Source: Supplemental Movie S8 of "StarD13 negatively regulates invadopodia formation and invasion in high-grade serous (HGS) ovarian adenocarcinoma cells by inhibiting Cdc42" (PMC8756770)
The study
The authors work with human ovarian cancer cell lines in culture. They deplete StarD13, a GTPase-activating protein reported to act on the Rho GTPases RhoA and Cdc42, and test what this does to migration, adhesion, invasion and invadopodia (actin-rich protrusions that degrade matrix).

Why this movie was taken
It is part of the RhoA experiments. A SKOV-3 ovarian adenocarcinoma cell was treated with StarD13 siRNA and transfected with a RhoA FRET biosensor. The single panel shows the FRET ratio (FRET image divided by CFP donor image) in false colour; a higher ratio means more active RhoA. No colour bar is given; blue is probably low, and red to white high. Areas outside the cell mask are black. Widefield imaging, 63x objective. The label says this is a magnified, contrast-adjusted area from the lower right of another movie. The printed clock runs from 00:00:00 to 00:02:10 (read as h:min:s), about 10 s per frame. No scale is given.

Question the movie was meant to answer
Where in a StarD13-depleted cell is RhoA active, and does that pattern change over about two minutes?

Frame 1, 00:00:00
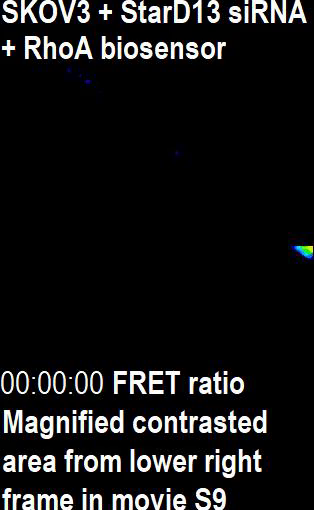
RhoA in this SKOV-3 ovarian cancer cell works as a membrane-associated switch: exchange factors load it with GTP, and GTPase-activating proteins such as StarD13 speed GTP hydrolysis and turn it off. In other migrating cells, GTP-bound RhoA drives contraction through ROCK and actin polymerisation through formins, and it fluctuates at the leading edge in under a minute (PMC4766498). In A549 lung cancer cells, StarD13 depletion raised a RhoA FRET ratio 1.6-fold, and RhoA inactivation lets tail adhesions disassemble (PMC7487901). The biosensor therefore tests whether active RhoA spreads or persists once that brake weakens. One caution is basic: a companion movie shows a cell matching this one in outline and interior detail, but labels it luciferase siRNA control, so whether StarD13 is depleted here is unsettled.

At the start, RhoA sensor fills the cell, but almost all of it reports below this display's floor. The companion's wider scale shows the dark cell body with a measurable ratio, lowest in the centre. Only a small wedge of rim clears the floor here, falling from its flat outer side toward the slanted margin facing the cell body. The flat side is a mask edge over thin cytoplasm, where ratios are least reliable. Darkness is not RhoA inactivity.

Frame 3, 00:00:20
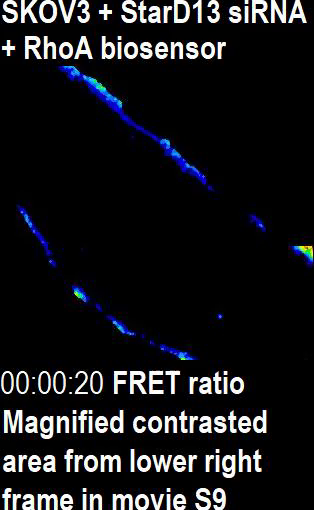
The RhoA ratio is rising throughout the cell, and its rim, which already reads higher than the centre, is the first part to cross the display floor. By 10 s weak, broken stretches appear along two cell edges, the one carrying the wedge and the one opposite. By 20 s both are long, mostly low contours with intermediate foci, and the wedge stays high. The companion movie of the matching cell, on a wider scale, shows the cytoplasm between them climbing too, so this is less a switch-on at the margins than the top of a cell-wide gradient coming into view.

GEF loading at the membrane could act this fast, and fibroblasts at steady state also keep a broad RhoA gradient falling inward from the edge (PMC4766498). Part of the lengthening is not activation, though: at 20 s the mask steps outward along stretches of both edges while the CFP image of the cell hardly moves. Such thin borders can acquire false ratio gradients when weak signals are divided (PMC8418531), so the separate patches need not be separate sites of RhoA activation. A weakened GAP is not needed to explain the rise, and the control label on the matching cell argues against assuming it.

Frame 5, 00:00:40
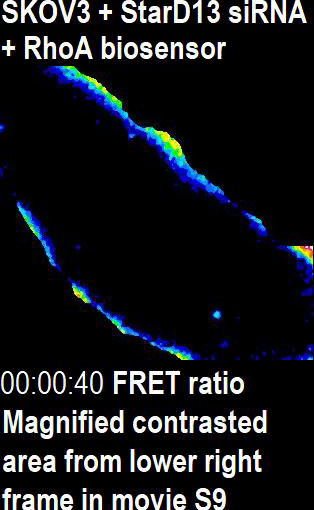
The RhoA ratio keeps climbing at both rims, but the sudden local change on the wedge-side edge is probably not RhoA switching. Part of that edge drops out at 30 s and returns at 40 s as a bulge with a much higher ratio. In the companion movie of the matching cell, the mask retreats there at 30 s and steps out at 40 s, while the cell border in CFP stays almost still. The analysis has therefore removed and then added a thin strip of cell margin; no protrusion is visible. The opposite edge rises mostly by 30 s, then levels off.

On both edges the ratio peaks on the outer flank and falls toward the dark area between them, which is cytoplasm still below the display floor. The wedge nearly joins the edge beside it and is part of the same rim. A single FRET/CFP shift would not give opposite gradients, but background error in thin margins could, alongside a real cortical pool of GTP-RhoA.

One interior punctum, faintly present by 20 s, strengthens at a fixed place. It is bright in CFP too, so it is a compact, sensor-rich structure, perhaps a vesicle, rather than a change in RhoA state alone.

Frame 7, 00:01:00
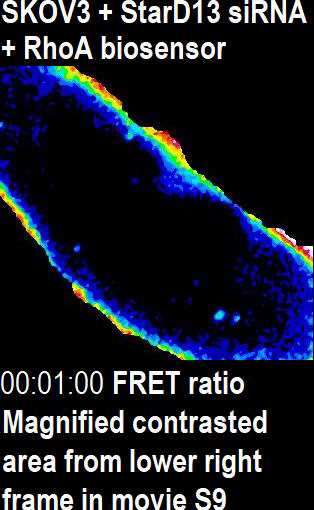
The RhoA ratio rises across the whole cell, and the display floor now passes inward from the rim. Most of the step comes by 50 s: both edges become almost continuous, with foci near the top of the scale, while a low ratio appears in the adjoining interior and at both ends of the visible area. This is a single cell body, with the wedge as part of its rim. The apparent inward spread is a threshold crossing, because the companion's wider scale shows the matching cell's centre rising along with its periphery. It is not evidence of a wave of RhoA activation.

GEF loading outpacing GAP activity could raise the whole cell like this, with most GTP-RhoA at the cortex. CFP bleaching alone is a weak explanation so far, since the matching cell's background-corrected CFP has hardly fallen; imperfect background subtraction or focus drift remains possible.

The near-saturated cap beside the wedge at 60 s is where the mask steps outward, so it is not a protrusion.

Inside, the persistent punctum strengthens and a neighbour brightens beside it. Without an actin, adhesion or matrix marker they cannot be called invadopodia.

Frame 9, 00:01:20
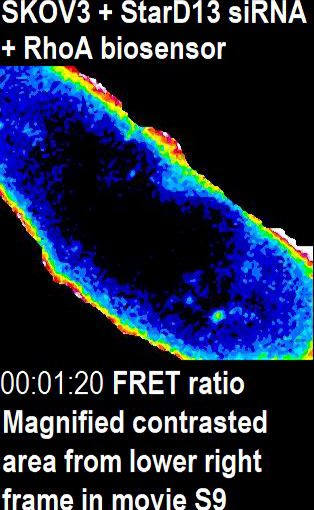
The RhoA ratio keeps climbing throughout the cell, so the part still below the display floor shrinks from 59% of the cell at 70 s to 42% at 80 s. The remaining core overlaps the region brightest in CFP in the companion movie of the matching cell. It is therefore sensor-rich, probably thick cytoplasm in which inactive, GDI-bound sensor dilutes the membrane signal. The matching cell's background-corrected CFP is only a few per cent below its starting value, so bleaching by itself still accounts poorly for the rise.

The rim keeps the highest ratio, and the CFP border stays nearly in place, so any added ROCK-driven tension has not visibly retracted the cell. The high-ratio bulge added by 70 s to the edge opposite the wedge is again an outward step of the mask without a matching step of that border.

Puncta behave individually: the persistent one holds at 70 s and strengthens by 80 s, its neighbour fades, and others brighten. They are also visible in CFP. In the companion's DIC image, granules have been getting crisper since the start, so structures moving into and out of focus can explain much of this turnover.

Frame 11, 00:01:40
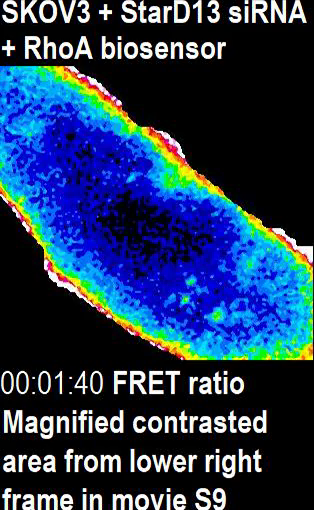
The RhoA ratio continues to rise through the cell body, and the part below the display floor falls to 22% at 90 s and 8% at 100 s, leaving scattered remnants in the thick centre. Rim and centre climb together and their order is kept, as expected if a cortical GTP-RhoA pool sits over a larger inactive one. A cell-wide drift in the measurement would look the same.

One place outpaces its surroundings: beneath the bulge on the wedge-side edge, an inward-reaching patch climbs to an intermediate ratio. At the same place in the matching cell, CFP gains on the surrounding cytoplasm, so more sensor is appearing there, either because it gathers on membrane or because a structure is coming into focus. Local GEF activity could add to this but is not required.

Two weak puncta also catch up with the persistent one, which no longer gains while the cytoplasm around it brightens.

The bulge on the opposite edge vanishes at 90 s and returns saturated at 100 s as the mask steps in and out, with no such movement of the cell border in CFP. That excludes a protrusion and retraction of this size, and no contraction is visible.

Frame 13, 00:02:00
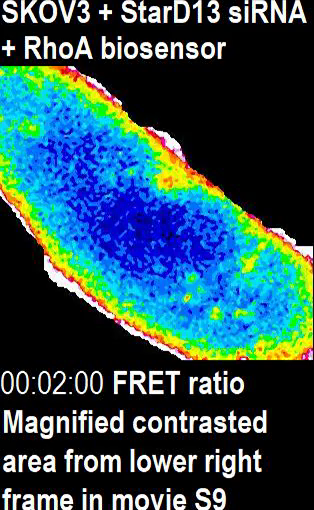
The RhoA ratio still rises across the whole cell: the part below the display floor falls under 1% by 110 s, and almost all cytoplasm reports by 120 s. The rim-to-centre order is preserved, with the lowest ratio where sensor is most abundant, as expected if inactive sensor in thick cytoplasm dilutes a cortical GTP-RhoA signal. By now the matching cell's background-corrected CFP has dropped by about a sixth, so bleaching could contribute to this late part of the rise.

The patch beneath the bulge is the clearest local event. It climbs at each step to a fairly high ratio without moving far inward, outpacing nearby cortex that read about the same at 90 s. It has also become bright in CFP, so it is a stationary, sensor-rich structure with a high ratio. Folded membrane or clustered vesicles carrying active RhoA would fit; a fixed site of GEF activity remains a guess.

Interior foci strengthen near both ends, and one punctum gains a hotter centre. They too are bright in CFP.

The bulge opposite the wedge persists within a widening saturated band, where the sensor signal is only a fraction of that in the cell body and the ratio is unreliable. No contraction is visible.

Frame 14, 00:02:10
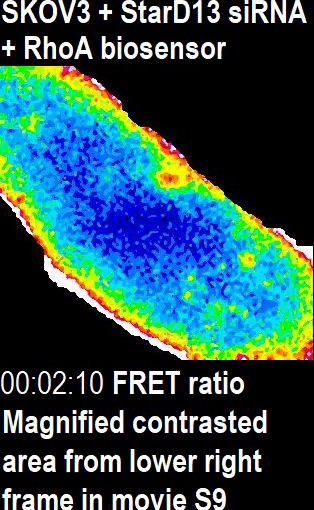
The RhoA ratio now rises only slightly across the cell body, while the patch beneath the bulge condenses to a hotter centre. The matching cell's CFP rises there against its surroundings in the same step, so more sensor is coming into view in a compact structure; this cannot be read as RhoA being switched on in place.

The wedge-side rim falls slightly, and not only beside the patch: the drop runs along much of that edge, while the opposite rim rises. This opposite change suggests a small shift between the FRET and CFP images or their mask rather than local inactivation by GAPs. The bulge loses most of its saturated cap for the same kind of reason, as the mask pulls in there. The hot punctum of 120 s fades while a focus nearer the wedge end becomes more compact, consistent with structures passing through focus.

Over two minutes this cell shows its highest RhoA ratio at the rim and in sensor-rich foci, without visible contraction. Because the matching cell is labelled a control in the companion movie, and the cell labelled StarD13-depleted there shows no such steady rise, this pattern cannot be attributed to StarD13 loss.

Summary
RhoA switches between GTP-bound and GDP-bound forms; exchange factors turn it on, and GAPs such as StarD13 turn it off. In other cells, active RhoA drives ROCK-dependent contraction and formin-driven actin assembly. This SKOV-3 cell is labelled StarD13-depleted, but a cell with the same outline and interior foci appears in companion Movie S7 as the luciferase control. Almost nothing is displayed at 0 s beyond a small piece of rim. The edges appear by 20 s, are nearly continuous by 60 s, and low signal then fills the cell from rim to centre until almost all cytoplasm reports by 120 s; the rise slows at 130 s. The companion's wider scale shows the whole cell above zero from the start and rising together, so the inward spread is a graded ratio crossing a display floor, not a travelling wave. Edge bulges come and go with the mask while the CFP cell border stays nearly still. One patch and several puncta change on their own timing and are bright in CFP. No contraction is visible.

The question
The movie answers this only in part. The apparent RhoA ratio is highest at the periphery, lower inside and lowest in the thick centre, and this order holds throughout. The level changes, rising across the cell for two minutes, more than the pattern does. Whether RhoA itself rises is unsettled. Background-corrected CFP in the matching cell barely falls in the first 70 s and is about 18% down by 130 s, so bleaching alone poorly explains the early rise; focus drift and background error remain. Weak thin margins can also create false edge gradients (PMC8418531). The movie cannot show an effect of StarD13 loss: the matching cell is labelled control, while the cell labelled StarD13-depleted in the companion dips and recovers to near its starting ratio despite losing over half its CFP. Which label is wrong cannot be decided here.

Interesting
1. The patch beneath the bulge stays in place and rises from low at 80 s to high at 130 s, more than nearby cytoplasm, while CFP there changes from dimmer to brighter than its surroundings. Elsewhere, more sensor goes with a lower ratio, so it is a distinctive structure: probably folded membrane or clustered vesicles, possibly with active RhoA. I am fairly sure it is local; a nonbinding sensor mutant, a membrane marker and a focal series would test it.

2. Interior puncta differ: the one already bright at 40 s gains until about 80 s, then plateaus and almost merges with its surroundings by 130 s, while two neighbours and a focus nearer the wedge end emerge. All are bright in CFP, and granules sharpen in DIC, so focus changes may set the timing. They could be vesicles, adhesions or invadopodia; endosome, paxillin or cortactin markers with a labelled matrix would help.

3. The saturated band on the edge opposite the wedge widens as the bulge's cap shrinks. Stepwise masking, weak sensor signal there and a small sideways drift are likelier than asymmetric cortical RhoA. Raw channels, registration and a fixed mask would separate these.

